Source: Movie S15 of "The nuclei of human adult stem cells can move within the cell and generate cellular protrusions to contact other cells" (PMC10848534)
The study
The authors culture human bone marrow-derived mesenchymal stem cells from healthy adult donors in neural induction medium (retinoic acid and dibutyryl cAMP, after 2 days in serum-free medium) and follow cell shape and the shape and position of the nucleus by live imaging.

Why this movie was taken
To follow neighbouring cells and their nuclei in the same field. Single view, phase contrast (grey, cell outlines) overlaid with green fluorescence from histone H2B-eGFP, which labels chromatin and so the nucleus. The plasmid was introduced by electroporation; untransfected cells have no green nucleus. White arrows were added by the authors. Widefield microscope, 40X objective, one image every 10 min, within the first 70 h after induction medium was added; exact start and end times are not given. No scale bar is visible in the frames checked.

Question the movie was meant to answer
What do the cells and their nuclei do over time in neural induction medium, and how, if at all, do neighbouring cells and their nuclei relate to each other?

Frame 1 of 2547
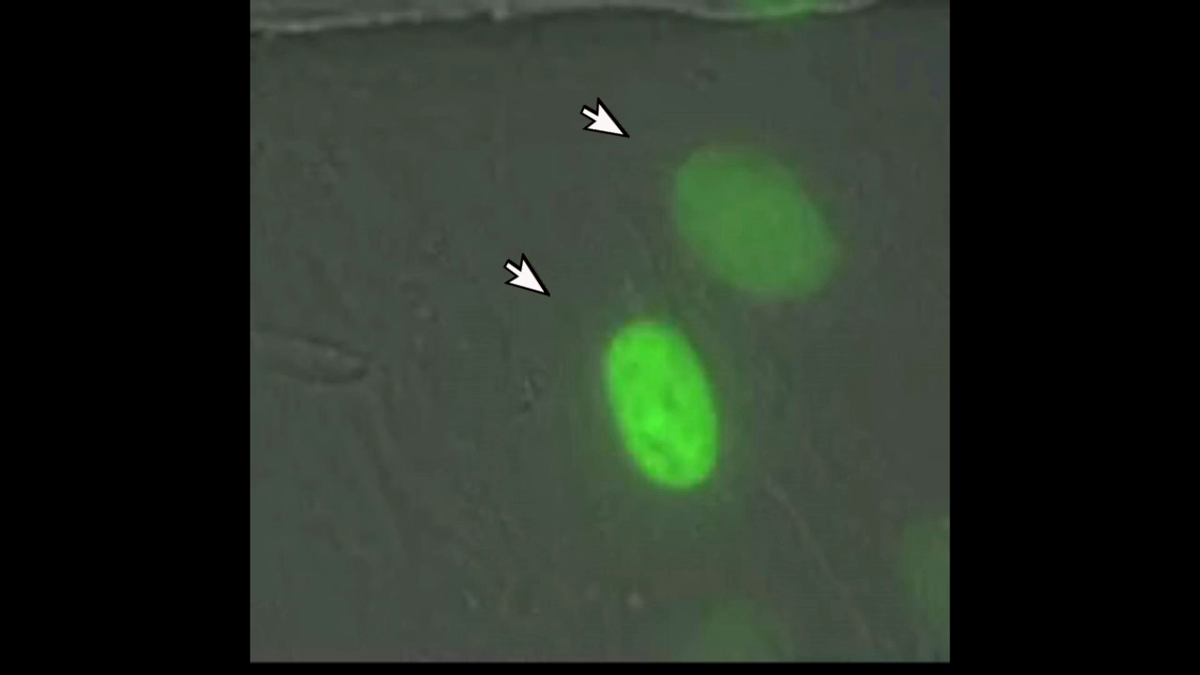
These mesenchymal stem cells from human bone marrow are in interphase and apparently still spread flat. The two arrowed neighbours have smooth oval nuclei with no condensed chromosomes, and their thin cytoplasm gives so little phase contrast that I cannot trace where one cell ends and the other begins. H2B-eGFP sits in the nucleosomes, so it reports chromatin. The lower nucleus is bright and mottled, with darker patches that are probably nucleoli, while its neighbour is dimmer and smoother. That most likely reflects how much plasmid each cell took up, or slightly different focus, rather than a different chromatin state.

In a spread cell, actin stress fibres anchored at adhesions typically press the nucleus flat, and LINC complexes couple the nuclear envelope to actin, microtubules and motors. Nuclear shape and position therefore report the forces inside the cell. Retinoic acid acts on transcription through its nuclear receptors, and dibutyryl cAMP activates PKA, which in many cells lowers RhoA-driven contractility and loosens stress fibres. The movie can test whether the cells round up, whether their nuclei move or deform, and whether neighbours make contact. The two nuclei now lie close together but separate, with long axes tilted roughly the same way; one frame cannot show whether that alignment is coordinated or chance.

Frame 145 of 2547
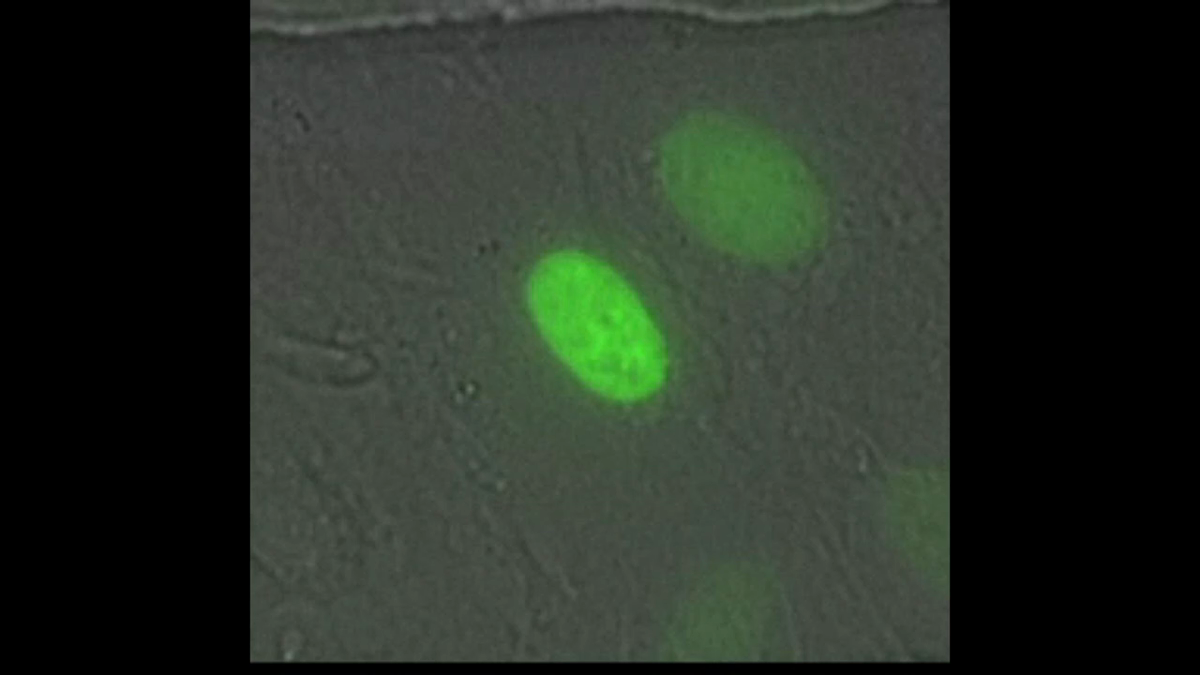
The cell carrying the brighter nucleus is repositioning and turning it while the cells stay spread. This nucleus barely moves at first, then picks up speed, shifting by a little over half its own length. Its long axis swings toward its direction of travel, making it more nearly parallel to the neighbouring nucleus. Its smooth oval outline and uncondensed H2B-eGFP chromatin persist, so it is being carried and turned without visible deformation or entry into mitosis.

The neighbour and the two dim nuclei shift less, in broadly the same direction, while the cell edge above stays nearly fixed. That argues against pure stage drift and for some shared movement, though each cell could be moving independently. Dynein and kinesin on the nuclear envelope, or LINC-coupled actin flow, probably supply the force. Because the cell borders remain untraceable, the whole cell may be migrating instead. The two arrowed nuclei stay separate, with almost unchanged centre-to-centre distance, so there is no sign of attraction yet.

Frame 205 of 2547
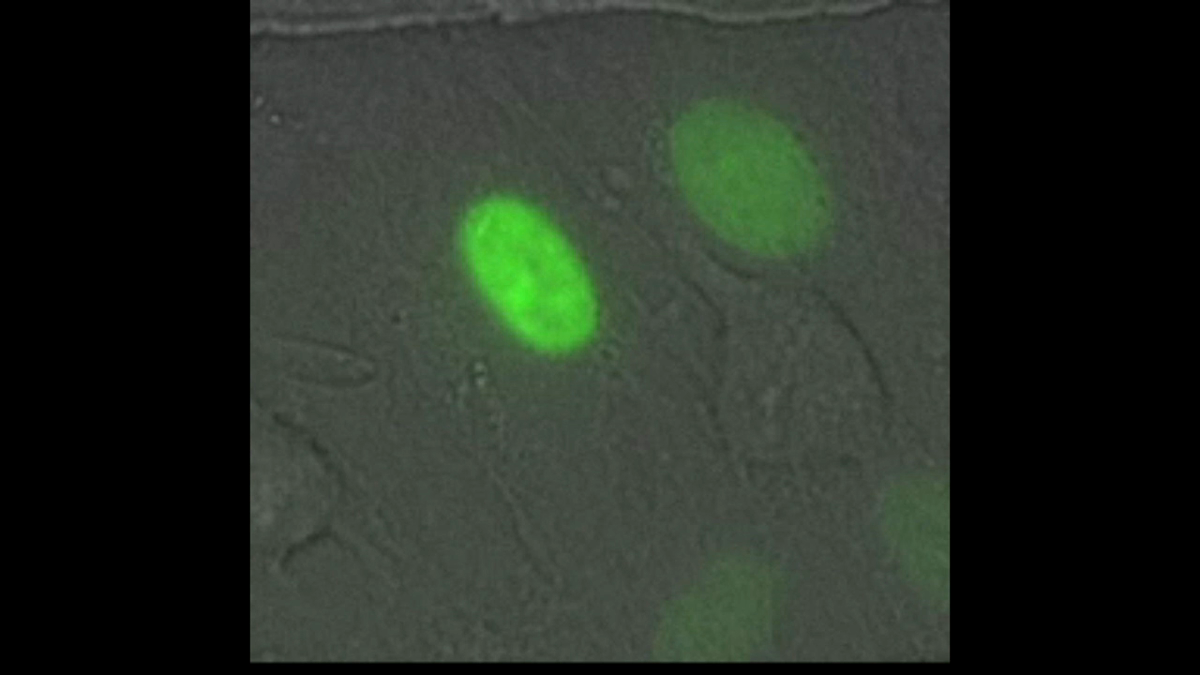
The brightly labelled nucleus keeps travelling at a fairly steady pace, covering about half its own length, while its neighbours hardly move. Its arrowed neighbour shifts only slightly and in a different direction, so the gap between them widens by roughly a fifth. This weakens my earlier suggestion of shared movement: the nucleus is behaving independently. It moves obliquely to its long axis and stays a smooth oval, so nothing visibly squeezes it. The granules beside it do not follow, which fits a nucleus pulled through cytoplasm by motors or actin flow, but they may lie in another cell or on the dish, so whole-cell migration remains possible.

Dark curved borders now enclose grainy areas without H2B-eGFP, one just below the neighbour's nucleus and another at the far side of the field. These are probably untransfected cells, or lobes of labelled ones, growing thicker as their edges draw in. Reduced RhoA contractility and adhesion remodelling under cAMP could contribute, though a focus change might also sharpen the borders.

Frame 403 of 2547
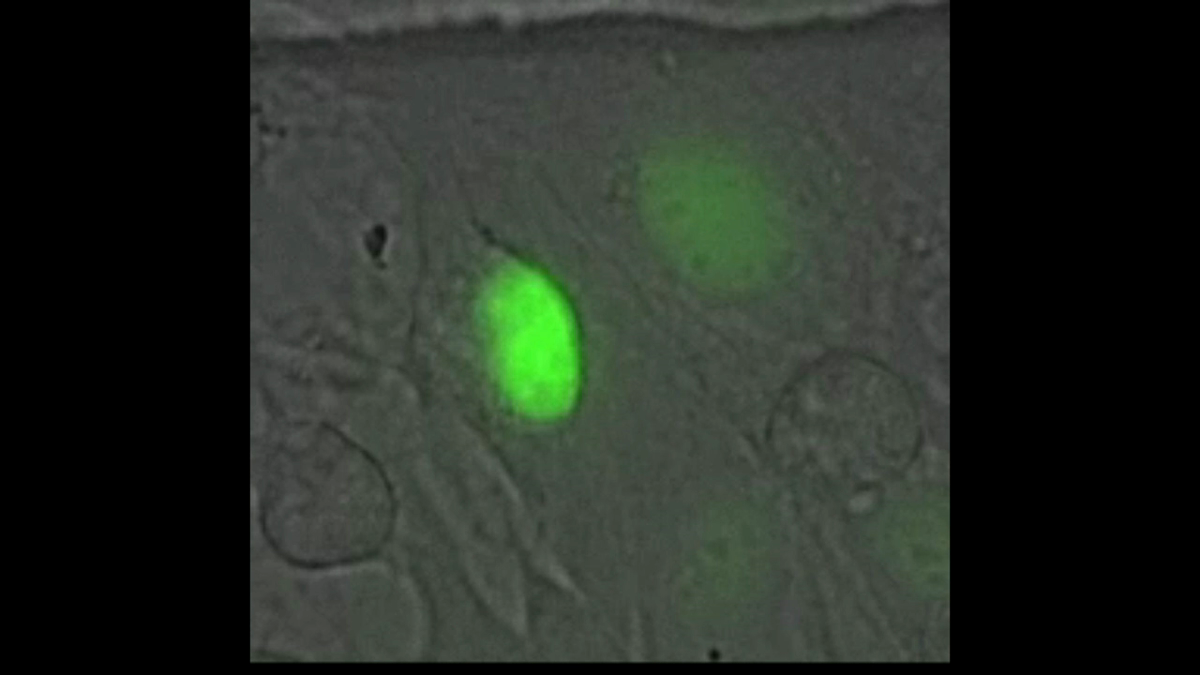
The cell with the brightest nucleus now seems to be drawing in around it, and the nucleus is deforming. The nucleus first slides slowly onward, then abruptly reverses as a dark cell border appears against the side facing its neighbour. It ends narrower and D-shaped, flattest along that border, which leads into a thin strand. Probably the cell is retracting and its cortex is pressing or dragging the nucleus. Its stronger H2B-eGFP signal fits a thicker nucleus, though focus also changes, and I see no mitotic chromosomes.

A thin edge sweeps across the arrowed neighbour's nucleus without displacing it, so cells here probably overlap. That nucleus later drifts slightly toward the bright one, narrowing the gap modestly, with no contact.

The two unlabelled grainy regions have become nearly circular and nucleus-sized, without the bright halo of fully rounded cells. I called them cells or lobes, but they could equally be untransfected nuclei. Tapered edges nearby suggest that other cells are narrowing too.

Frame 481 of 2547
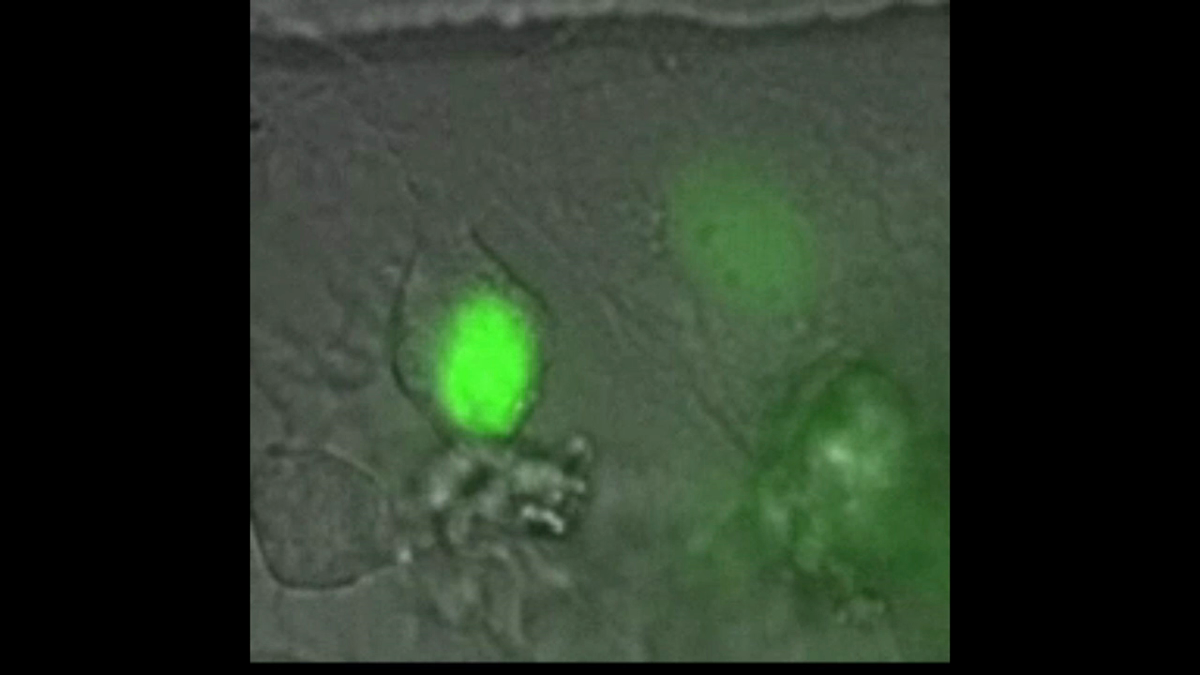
The cell with the bright nucleus has drawn in further, leaving a compact body that tapers at both ends. Both its borders can now be followed, which supports the earlier idea of a retracting cell. Its nucleus loses the flat side and becomes a narrow oval, tilts a little, and slides gradually away from the border that had pressed on it. Probably cortical pressure eased or the nucleus was pulled inward; no chromosomes condense.

The neighbour's nucleus stays smooth and drifts slightly the other way, so the gap widens by about a quarter, reversing the earlier modest approach.

The unlabelled profile near the bright cell turns from circular to angular, with drawn-out corners, which favours a contracted cell over a bare nucleus, without proving it.

A coarse granular clump suddenly appears beside the bright nucleus, and a blurred fluorescent mass covers the other unlabelled profile and the dim nuclei. Their sudden arrival suggests drifting dead or detached cells rather than division or death in place.

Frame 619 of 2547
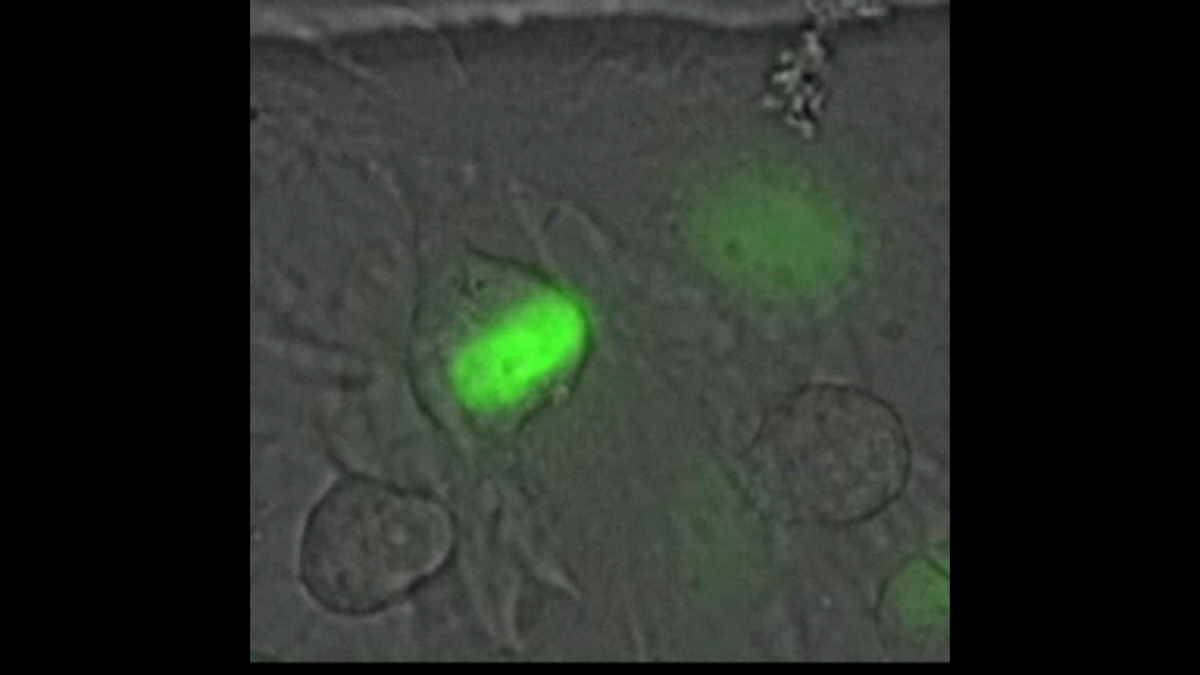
The compact cell stops drawing in and loosens slightly while turning and stretching its nucleus. It looks most contracted early on, as a bulb with a process at each end, though softer focus exaggerates this. The nucleus then swings by roughly 50 degrees, mostly in one early burst, and becomes longer and narrower. Its leading tip creeps to the border facing the arrowed neighbour, which bulges around it. Motor- or actin-driven torque, plus squeezing by the cortex, probably explains this. Nucleoli-like gaps reappear in H2B-eGFP, so chromatin remains in interphase.

The long axis now points roughly at the neighbour's nucleus, and thin protrusions appear on that side, but the gap is nearly unchanged; attraction is not shown. The neighbour's nucleus turns modestly the other way, ending the early alignment.

The nearby unlabelled profile rounds up, then extends a point toward the bright cell, further favouring a cell. The fluorescent masses come and go, leaving the structures beneath intact, which supports drifting debris.

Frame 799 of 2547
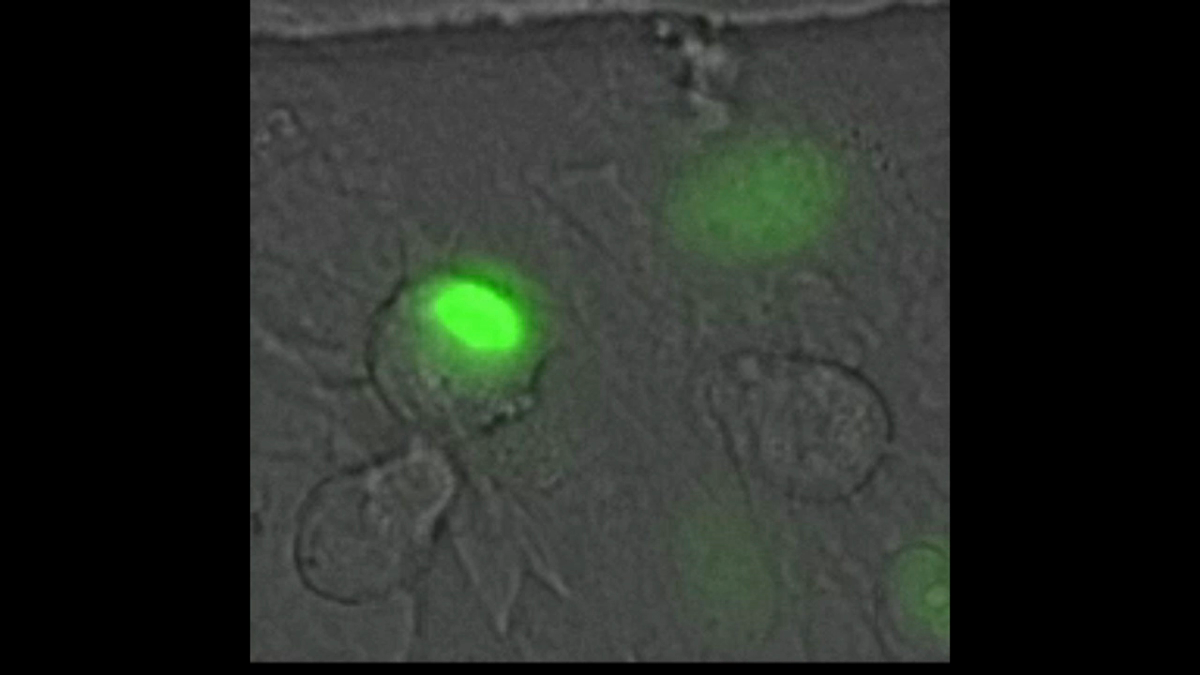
The bright cell resumes contracting: it withdraws its tapered end and becomes nearly round by late in the interval, so the loosening I noted was only a pause. Its nucleus first broadens and dims, then abruptly develops a brighter half beside the border, swings through roughly 60 degrees to lie along that border, and shrinks to about 60% of its broadest projected area. H2B-eGFP intensifies as the profile shrinks, as expected if the same chromatin is thicker or a flattened nucleus has tipped or folded, with cortical tension and lost adhesion probably driving it. Chromatin compaction, including early death, is also possible, but I see no chromosomes or nuclear fragments.

The adjacent unlabelled cell rounds up, then pushes a lobe up to the bright cell's border. They appear to touch, though they could overlap. The lobe reaches the border about one image before the nucleus makes its main swing, so a push from this contact could have contributed, but the cell's own contraction at the same moment explains the swing equally well.

The arrowed neighbour's nucleus stays broad and pale, changes its tilt and ends slightly farther away. The two nuclei therefore turn without converging.

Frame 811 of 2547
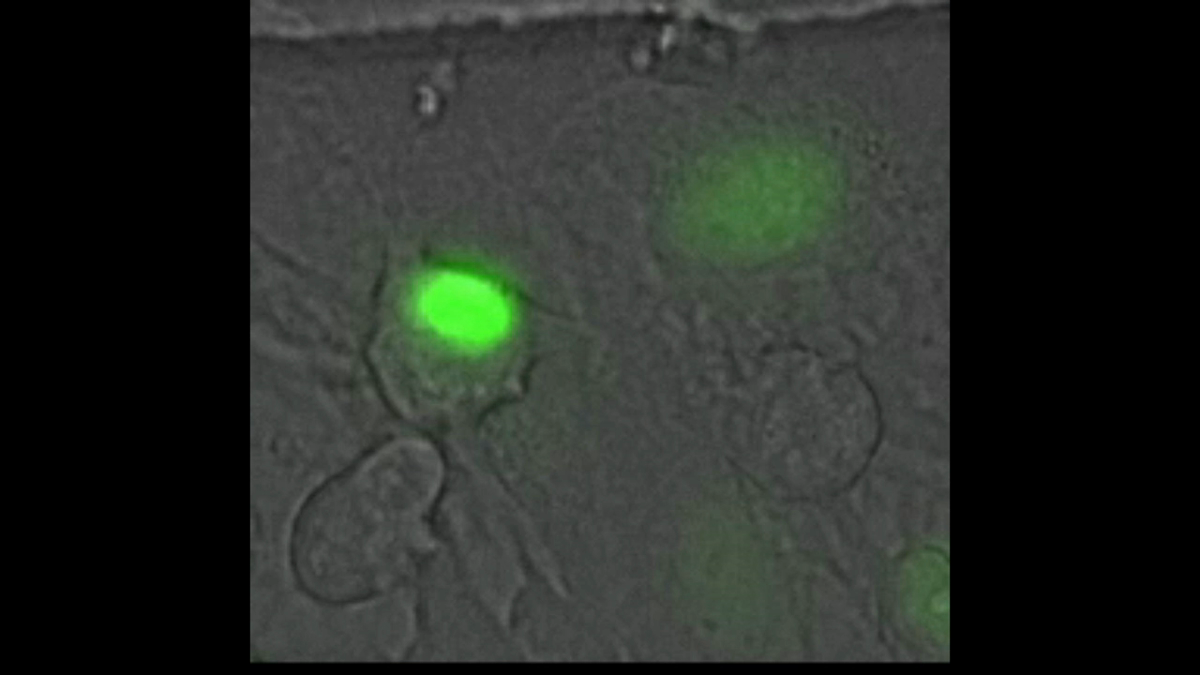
The bright cell keeps its contracted form over this short interval, probably about 20 minutes, and its nucleus changes little. The nucleus tilts by under 10 degrees and slides a short way along the border it lay against, with almost unchanged length and width, so it is rolling or being nudged rather than re-flattening. The cell outline turns from nearly round to more angular, with a flared upper edge and a thin strand toward the arrowed neighbour's side, which suggests that cortical tension has eased locally. The intact smooth outline gives no sign of nuclear fragmentation, though saturated H2B-eGFP hides chromatin texture.

The adjacent unlabelled cell flows into its lobe: the body and lobe, previously separated by an internal edge, merge into one smooth bean shape with small bulges on one side. This fits cortical contraction pushing cytoplasm forward, as in blebbing. Its tip still abuts the bright cell without indenting it.

The other unlabelled profile loses its side extension and rounds up. The arrowed neighbour's nucleus barely changes, so it shows no response to the bright cell's movements.

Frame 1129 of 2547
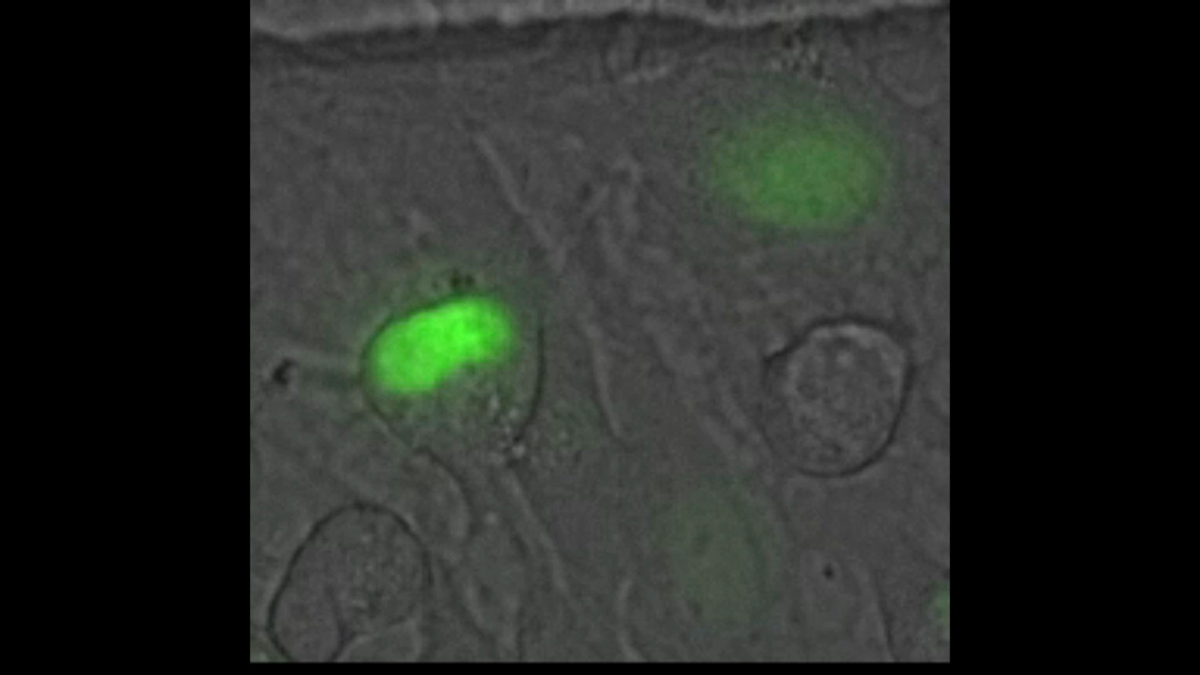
The bright cell stays contracted, but its nucleus keeps turning and changing shape inside it. It compacts, extends a dimmer lobe into the granular cytoplasm, stretches along the border toward the arrowed neighbour and compacts again. It then broadens and swings through about 75 degrees to stand across the cell, tips back as it compacts once more, and finally swings back beyond its earlier tilt. It ends kidney-shaped, its concave side facing granular cytoplasm. Uneven cytoskeletal pulling and pressing probably drives this; in other cells such a dent often houses the centrosome and Golgi, but neither is labelled here. Kidney-shaped nuclei at the cell edge have been described before in human marrow stem cells under neural induction (PMC9712539). As the profile widens, H2B-eGFP dims and texture returns, so the earlier intensity largely reflected a tipped or folded nucleus, and early death is now unlikely.

The adjacent unlabelled cell pinches its lobe into a small bleb-like bulge, then withdraws and rounds up, so that apparent contact was transient. The other unlabelled profile now shows a nucleus-like disc inside its border, supporting a rounded, untransfected cell.

The arrowed nuclei briefly come closer during the stretch, then separate to a gap about a quarter wider than before. Thin processes now lie between them, of unclear ownership.

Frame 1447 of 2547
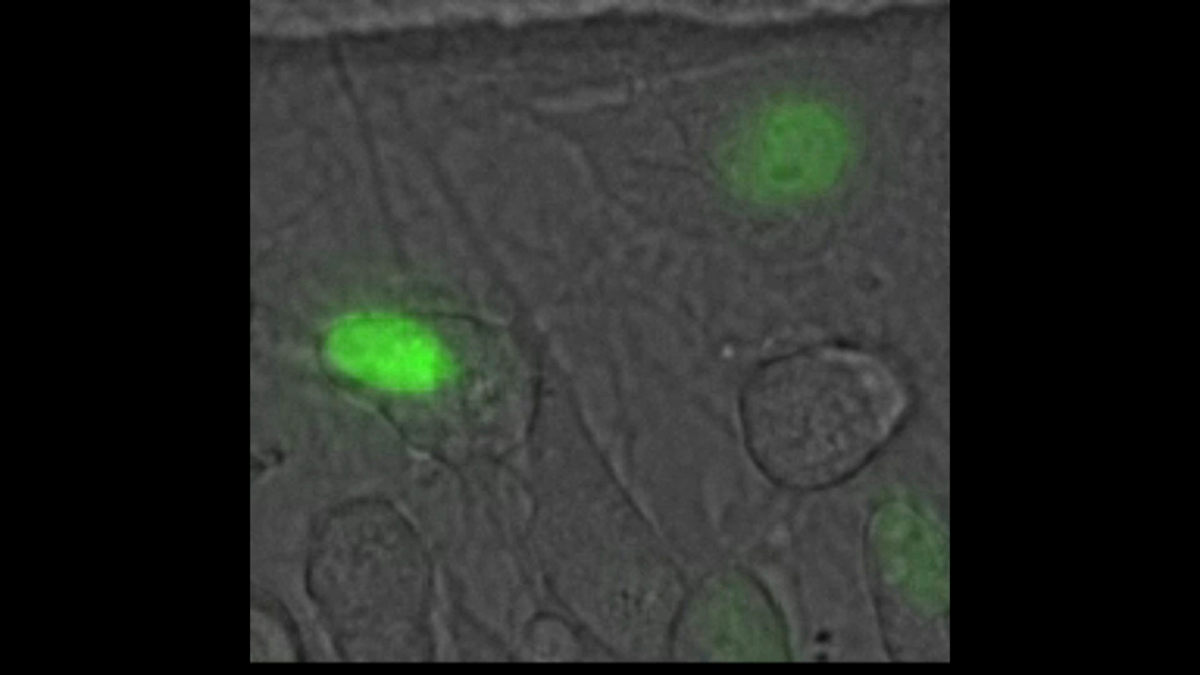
The bright cell goes through two quick rounds of tightening and then squeezes its nucleus out to the pole facing away from its arrowed neighbour. The nucleus first lies lengthwise, then compacts to a nearly round, intense profile as the cell rounds up. It slips briefly toward the side, is drawn back near the centre of the sphere, and then lies obliquely across the cell's dark border with a waist just where that border runs. The two parts never separate, and within a few images the nucleus is a smooth oval again, mostly outside the granular body under a thin membrane. This looks like a nucleus passing through a constriction into a side bulge, not division, although folding could give a similar waist. Probably cortical contraction pushed it out where the cortex gave way, and the body then became angular; the nucleus might instead have been hauled outward, raising the bulge itself.

The neighbour's nucleus becomes smaller, rounder and sharper, with nucleoli-like gaps, so it may be contracting too, though focus contributes. The arrowed nuclei end about 15% farther apart.

Dark borders now also closely surround two dim H2B-eGFP nuclei. Other cells are probably drawing in around their nuclei as well, unless these borders are nuclear edges.

